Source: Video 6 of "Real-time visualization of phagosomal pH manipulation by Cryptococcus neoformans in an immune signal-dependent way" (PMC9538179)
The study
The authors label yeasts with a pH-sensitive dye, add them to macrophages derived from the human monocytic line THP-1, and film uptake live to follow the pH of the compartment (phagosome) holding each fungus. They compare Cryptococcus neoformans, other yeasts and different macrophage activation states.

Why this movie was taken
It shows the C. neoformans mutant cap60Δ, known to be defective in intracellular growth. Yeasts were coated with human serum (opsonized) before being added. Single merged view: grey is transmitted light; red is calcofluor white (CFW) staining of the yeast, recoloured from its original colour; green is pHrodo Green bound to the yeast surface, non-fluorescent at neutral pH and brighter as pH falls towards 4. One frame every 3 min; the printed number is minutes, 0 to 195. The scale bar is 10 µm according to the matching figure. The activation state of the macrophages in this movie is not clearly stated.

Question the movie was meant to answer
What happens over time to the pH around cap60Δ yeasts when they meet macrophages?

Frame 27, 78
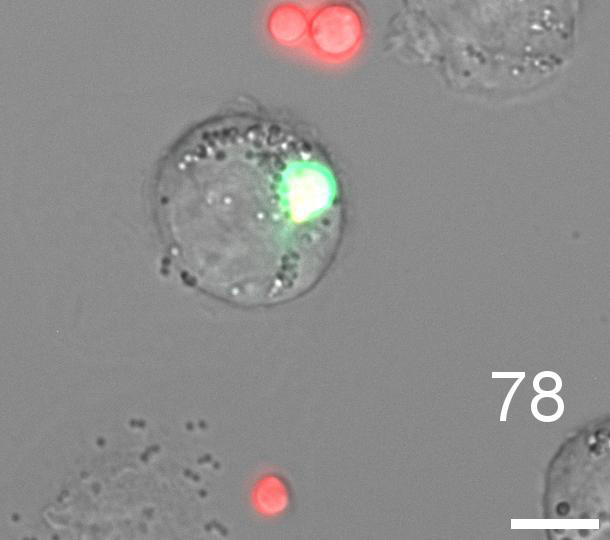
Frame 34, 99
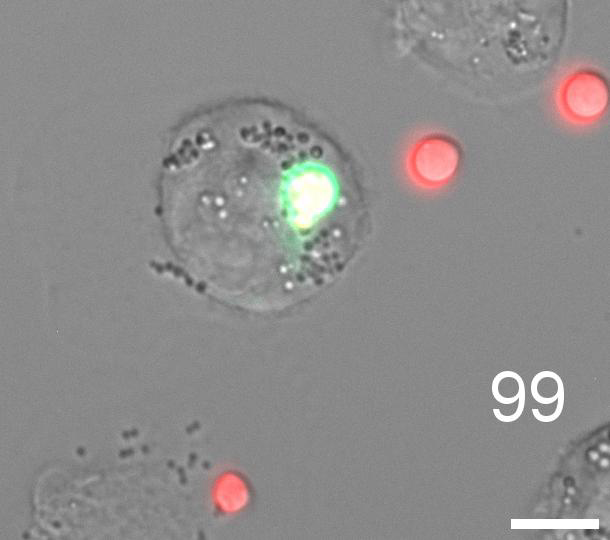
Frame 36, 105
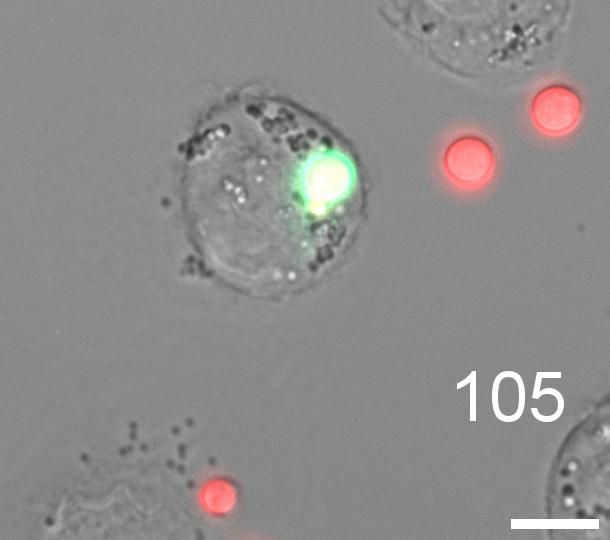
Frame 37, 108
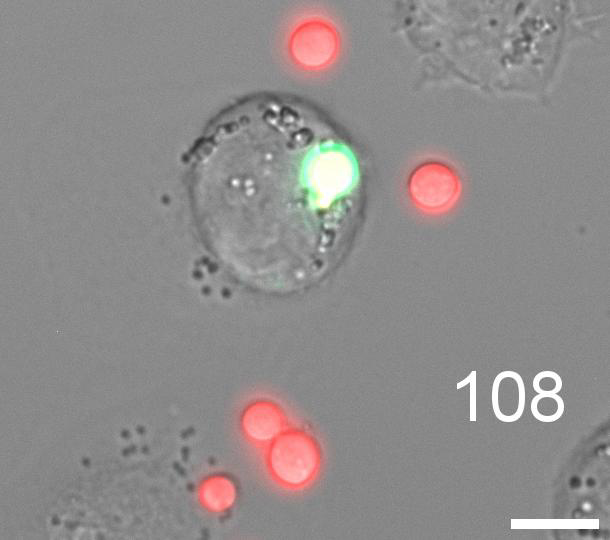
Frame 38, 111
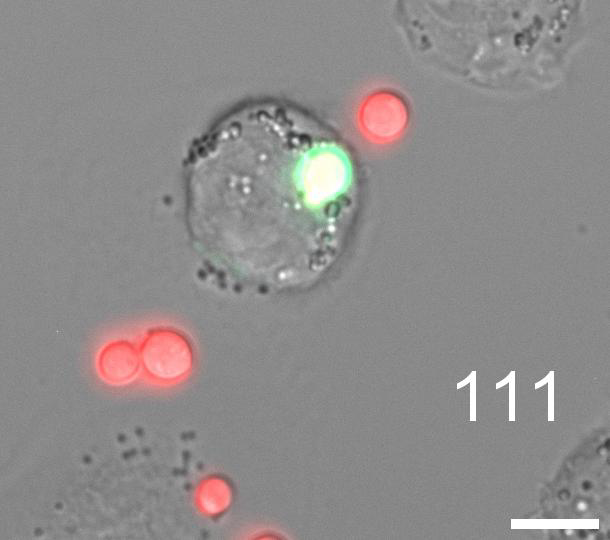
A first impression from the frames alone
One-sided pHrodo tail extends from the bud-like end of the phagosome. Seen: faint pHrodo reaches into cytoplasm mainly on the side of the bud-like tip, which is also the trailing side of the orbit, and fades after about 108-120 min while the phagosome stays saturated. Simple glare should be more even and should not fade alone. Established: phagosomes can form tubules and vesicles that remove content, and pHrodo needs an acidic lumen to be bright. Inference: dye-bearing wall material may leave through tubules or vesicles at one pole. Scattering by the granules packed on that side, or defocus of a tapered phagosome end, could also contribute.

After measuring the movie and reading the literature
Acid-dye signal spreads one-sidedly from a yeast's compartment
In one filmed macrophage, for about half an hour after it swallowed a yeast, faint acid-sensing dye reached 4-6 µm out of one side of the yeast's compartment and specks appeared elsewhere in the cell, which may mean labelled material was passing into other acidic vesicles.

The tests that would settle this cannot be run: there is no membrane marker, z-stack, raw unsaturated channel or fission block. The movie contains one infected cell and one cap60Δ phagosome, so the count is 1 of 1.

What is seen is clear. As a macrophage digests a budded yeast whose surface dye brightens in acid, green signal extends from one side of the phagosome. In frames 26-35 one sector holds 14.5 display levels 2-2.7 µm from the edge, while the sectors above and to the right hold about zero; earlier the halo was weak and nearly even. The tail reaches 4-6 µm in frames 24-36, shrinks at frame 37 and flickers away. The phagosome stays saturated, so its own pH cannot be followed. Detached specks appear in 0 of 13 frames before lighting and up to 23 of 53 after, some of those being halo or tail.

What it means is inferred. I favour labelled material sitting in acidic vesicles or lysosomes near the nucleus (60%). Granules lie above and below, yet mainly the lower side is bright. The signal fell from frame 32 to 37 while the picture became sharper. Serum was applied before the amine-reactive dye, so digestible serum proteins were probably labelled. Tubules are untested.

Some measurements go against this. Over frames 22-46 the haze rises with sharpness and phagosome elongation (rho about 0.6), although not within frames 25-40. The tip and haze differ by 29-47° in four frames but agree within 2-12° in frames 34-36. A tapered, partly out-of-focus phagosome therefore remains a real rival (24%). Early and late remnants follow granule texture, so scattering adds to them.

Elsewhere, S. cerevisiae (Video 1) gives a weaker late fan and specks (0/16 before, 14/44 after). cps1Δ and wild type (Videos 5 and 2) give no specks and almost no sector signal; Video 3 has no specks; Video 7 fails its own control. The effect is thus neither general nor tied to cap60Δ.

The source paper does not mention it. Figure 1F contains a small still from the period and Figure 2D only sorts acidification behaviours. Phagosome fission and content exchange are established, and loss of digested content to the outside is known. What remains new is one transient, one-sided intracellular example, with a practical caution that pHrodo signal may not stay on the yeast.

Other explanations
1. Light from an out-of-focus or tapered part of the phagosome or bud, 24%. For: bud side; alignment within 2-12° in frames 34-36; correlation with elongation over frames 22-46; cell rounding from about frame 39. Against: offset of 29-47° in four frames; no correlation with visible tip area (rho 0.20, and -0.18 in frames 25-40); haze is stronger when the phagosome image is smaller (rho -0.52, frames 25-40), opposite to blur of the phagosome. It does not explain the detached specks.
2. Scattering or lensing by granules, 11%. For: correlation with granule texture of 0.6-0.8 in frames 21-24 and 0.4-0.75 in frames 41-45, and 0.40 and 0.53 at frames 30 and 32. Against: mostly below 0.3 in frames 26-36, with granules above and below but signal mainly below.
3. Autofluorescence or display scaling, 4%. Against: specks 0/13 before lighting and a steady background from frame 17. Display clipping hides weak signal, so cutoffs are not quantitative.
4. Cytosolic leak, 1%. pHrodo would be dim at neutral pH (established), and Video 3's whole-cell tint looks different.

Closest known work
Nearest opened: PMC9163141 (passages), in which macrophage phagolysosomes transiently neutralize and release soluble content; pHrodo-labelled fixed yeast showed the neutralization, and content release was shown with beads. Same: digested cargo can leave the compartment. Different: release is outside the cell; here signal stays inside and no neutralization is visible, although saturation would hide a partial one. Left as new: only the one-sided, transient, intracellular pattern around one live acapsular Cryptococcus.
PMC5455985 (passages): review stating that phagosomes undergo fusion and fission, with limited kiss-and-run exchange. Same process; no yeast example in the passages read.
PMC7946854 (passages): review; lysosome-rich perinuclear zone and, in a cited title, phagosome protrusions along microtubules.
PMC5261003 (listing only): antigen sorting after phagocytosis. PMC9302974 (listing only): Cryptococcus phagosome pH and escape.
Dedicated phagosome-resolution papers recalled from memory were searched for but not found, so novelty is not established.

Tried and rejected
Even glare: rejected by the sector profile. Granules as main cause: not supported. Bud or tapered phagosome: not rejected, since offsets vary and haze follows sharpness and elongation over frames 22-46. Red channel as scattering control: uninformative, because R-B goes negative wherever green is strong. Phagosome dimming: not measurable, saturated. Video 7 as a repeat: dropped, its detector fires before lighting (10/19 frames), and the 28.7 at frame 21 is the new bud. Video 5's detector also fired in 2/10 frames before lighting, so it has false positives. cap60Δ specificity: rejected as a claim, since S. cerevisiae shows related specks. A weaker green display in Video 5 could hide a faint tail.

